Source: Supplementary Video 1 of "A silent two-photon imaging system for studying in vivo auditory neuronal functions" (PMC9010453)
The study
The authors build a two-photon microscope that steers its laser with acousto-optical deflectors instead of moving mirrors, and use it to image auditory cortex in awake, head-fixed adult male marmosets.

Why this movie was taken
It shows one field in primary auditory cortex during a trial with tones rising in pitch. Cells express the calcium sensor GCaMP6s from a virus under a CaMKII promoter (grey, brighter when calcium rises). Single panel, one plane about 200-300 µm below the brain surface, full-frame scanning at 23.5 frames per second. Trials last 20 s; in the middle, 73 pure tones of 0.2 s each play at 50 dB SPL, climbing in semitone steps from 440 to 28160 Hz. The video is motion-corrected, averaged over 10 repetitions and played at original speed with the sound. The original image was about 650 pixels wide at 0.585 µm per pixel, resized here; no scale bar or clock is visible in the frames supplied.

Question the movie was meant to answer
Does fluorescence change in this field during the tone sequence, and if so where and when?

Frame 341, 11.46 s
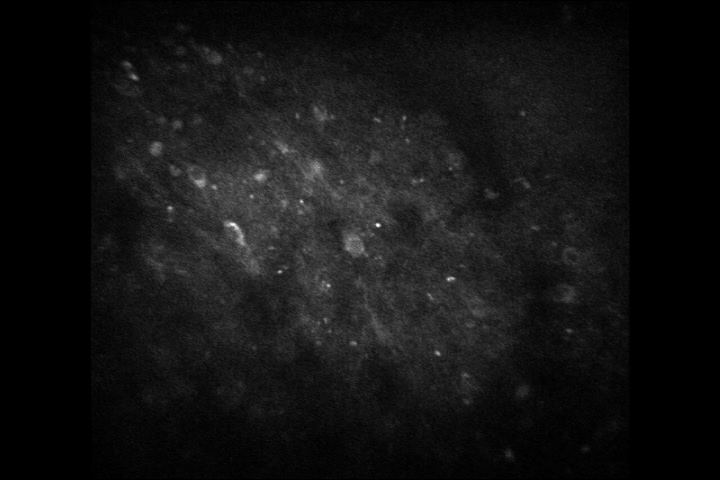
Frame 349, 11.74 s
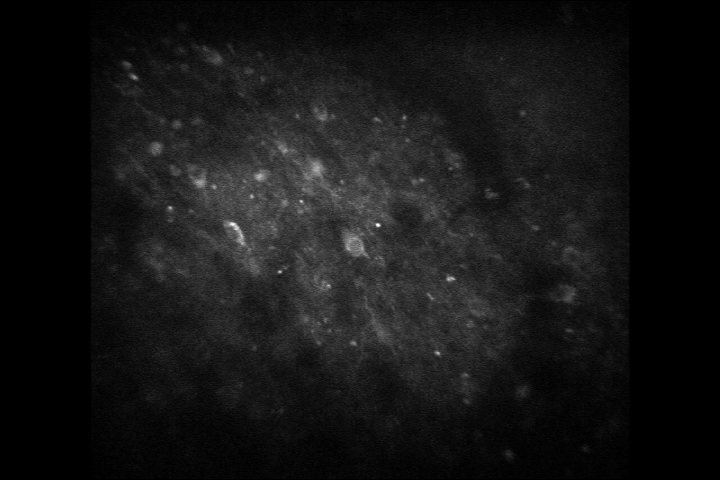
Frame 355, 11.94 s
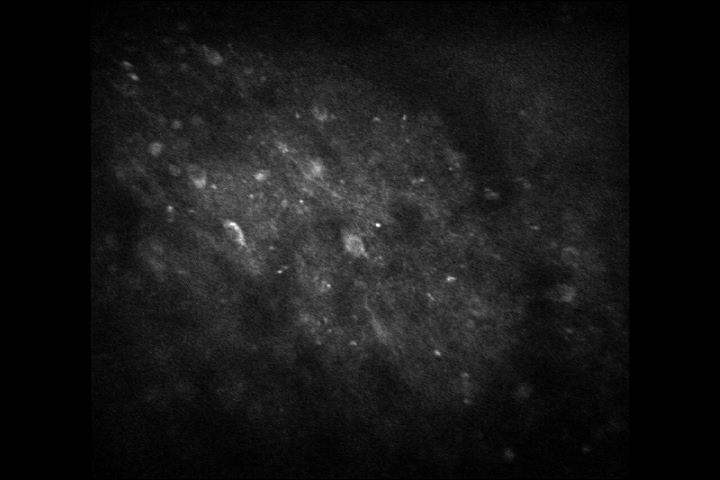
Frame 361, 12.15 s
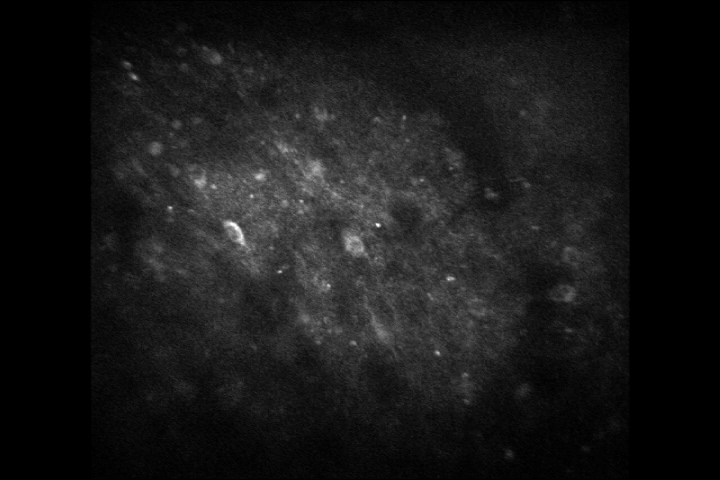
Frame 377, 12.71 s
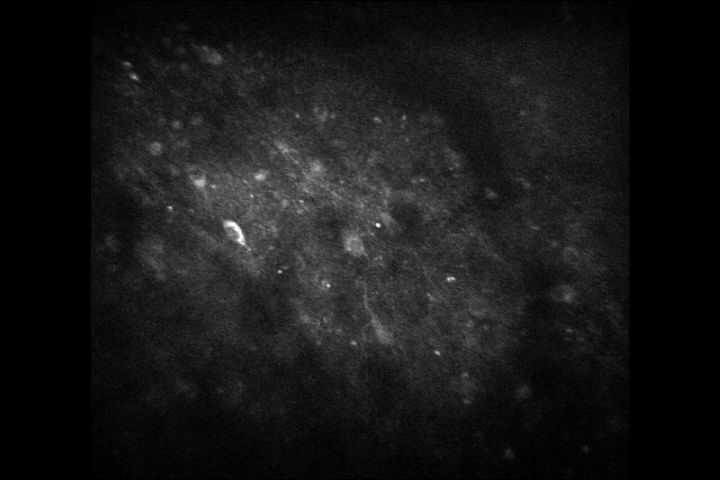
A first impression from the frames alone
Two adjacent neurons are tuned more than an octave above the patch they sit in, and the neuropil does not follow them. Seen in the frames: neuropil and many cells peak near 12.3 s, but these two touching somata give their largest rises from 14.9 s, when the neuropil is flat or falling and the central soma hardly changes. Inference: if the tones began near 2.7 s, the patch prefers about 5-7 kHz and the pair about 15-20 kHz. Established knowledge: marmoset A1 is tonotopic and neighbouring cells are expected to share roughly similar best frequencies. A matched pair of outliers suggests a micro-cluster with shared unusual input, perhaps clonally related cells, instead of random scatter. The quiet neuropil means most local fibres do not share that drive. The notes report the order of the cells but do not stress this local mismatch.

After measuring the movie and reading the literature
Two neighbouring neurons prefer higher tones than nearby cells
In one field of marmoset auditory cortex, two neurons about 23 micrometres apart respond best to tones near 18 kHz while a cell about 30 micrometres away responds best near 6.5 kHz, but one more of 13 other sampled cells also favours high tones and much of the surrounding tissue responds weakly in the high range too.

What is missing comes first. Frequency preference needs randomised tones at several levels, and the movies offer two fixed sweeps at one level, averaged over ten repetitions, in one field. Input source and lineage cannot be tested here.

Within that limit, the late response of the two cells is real. Rising tones drive them at 15.6-15.7 s, when the central soma (12.15 s) and neuropil (12.3 s) have already peaked. Falling tones should reverse the order, and do: 4.4-4.5 s for both cells, 8.0 s for the central one. Together these give about 17.4 and 18.0 kHz against 6.4 kHz, near 1.5 octaves across roughly 31 µm. Neuropil subtraction keeps the result, drift is at most 0.2 pixel, and 40 bright puncta do not brighten. The paper's ten single repetitions show it, weakly in one.

How unusual are they? Among 13 other somatic ROIs, 7 favour lower tones in both movies, 5 change with direction and 1, 85 µm away, favours high tones in both. A decay-corrected estimate is less kind and puts 5 of 13 above 13 kHz. The pair are the strongest high-tone cells here, not the only ones. They are also not clearly touching (centres about 23 µm apart) and not identical: only the lower has a strong 13.3 s peak, only the upper a separate 16.7 s peak.

The claim that neuropil ignores their drive is partly wrong. Both high-range peaks, one in each movie, appear in 45 of 72 neuropil tiles, and in 13 of 25 beyond 125 µm. The high range exceeds the low in 45 of 72 tiles descending but 0 of 72 ascending. Evidence also points the other way. The late ascending step shrinks with distance from the pair (rho -0.42), pooled left neuropil lacks it, and 57 of 72 tiles already peak just after the descending sequence begins. Spill-over, a coarse gradient and a high-tone onset therefore remain live. I put a genuine distant high-tone neuropil response at 0.55.

The source paper plots both cells in Fig. 3e-g, in both directions and repetition by repetition, but speaks of a "shared range" of 7-20 kHz. Octave-scale outliers are known in ferret and mouse, and mouse thalamic boutons mix frequencies locally. What remains new is one marmoset example and its direction-dependent neuropil.

Verdict: a real tuning difference of an ordinary kind. The private or clonal micro-cluster is untested and not needed.

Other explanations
1) Micro-cluster with private or clonal input: 0.07. For: 2 of 2 high, best of 105 correlations, 12 of 13 other ROIs not high in both movies, late neuropil step weakens with distance. Against: one other high ROI 85 µm away; 13 of 25 far tiles show both high-range peaks; the two cells' peaks differ; correlation does not fall with distance over ROIs (rho -0.02). Lineage and inputs untested.
2) Order, accumulation or onset effect instead of tuning: 0.05 for the pair, since its peak moves from 15.6 to 4.5 s. For the neuropil it is serious, about 0.35: 57 of 72 tiles have a peak at 3-3.9 s after the 28 kHz start. The 440 Hz start gives no such rise (-8%), so a generic onset is less likely, but a high-tone onset stays possible.
3) Coarse gradient: 0.3 as a contributor. Neuropil index repeats between movies (rho 0.83) and varies with x (0.31, 0.56) and y (-0.67, -0.52). It does not by itself explain 1.5 octaves in about 31 µm.
4) Spill-over from the bright pair into neuropil: 0.35 as a contributor (distance rho -0.42).
5) Contamination making the pair look alike: 0.15 as a contributor.
6) Motion, brightness or focus artefact: under 0.03.
7) One or two trials driving the average: under 0.03.

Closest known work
PMC9010453 (opened): same cells, both directions plotted; mismatch not discussed.
PMC7269667 (opened, passages; nearest other paper): ferret and mouse A1 two-photon. One ferret field spans 2.2-19.9 kHz with 9% of BFs over an octave from the mean; neuropil can change BF; it cites Zeng 2019 that marmoset A1 is more tonotopically organised than rat. Same: octave-scale outliers. Differs: species, randomised tones, many fields.
PMC5614559 (opened, passages): neighbouring mouse thalamic boutons can be octaves apart; axons, not bulk neuropil.
PMC8645005 (opened, passages): marmoset A1 two-photon; closer apposition among cells of the same call selectivity; calls, not tones.
PMC3949116, PMC5133762 (not opened; search openings only): mouse fine-scale heterogeneity; clonal connectivity, a lead only.
Zeng 2019 not found.
Left as new: only this marmoset example, with the neuropil's dependence on sweep direction; n = 1 pair, 1 field.

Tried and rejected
Pairing the tallest neuropil peaks across movies gave 11 kHz at an impossible lag of -1.7 s. Pairing the matching peaks instead gives about 6.6 and 17.5 kHz, but that pairing is a choice and the high one is mixed with onset. My first report said the neuropil carries the pair's band; tile counts (45 of 72; 13 of 25 far) and the distance trend narrowed that. The left-soma neuropil, cited there as support, has no late ascending peak and is withdrawn as clean evidence. A decay-corrected both-direction estimate put 5 of 13 other ROIs above 13 kHz, against the pair being unusual; with plain response windows only 1 of 13 is high in both movies, so the count depends on method. ROI positions were read from the figure. The first ROI script crashed. All-spot controls mixed in active processes, so 40 bright puncta were used. Tile result without excluding responsive pixels is similar, 50 of 72.

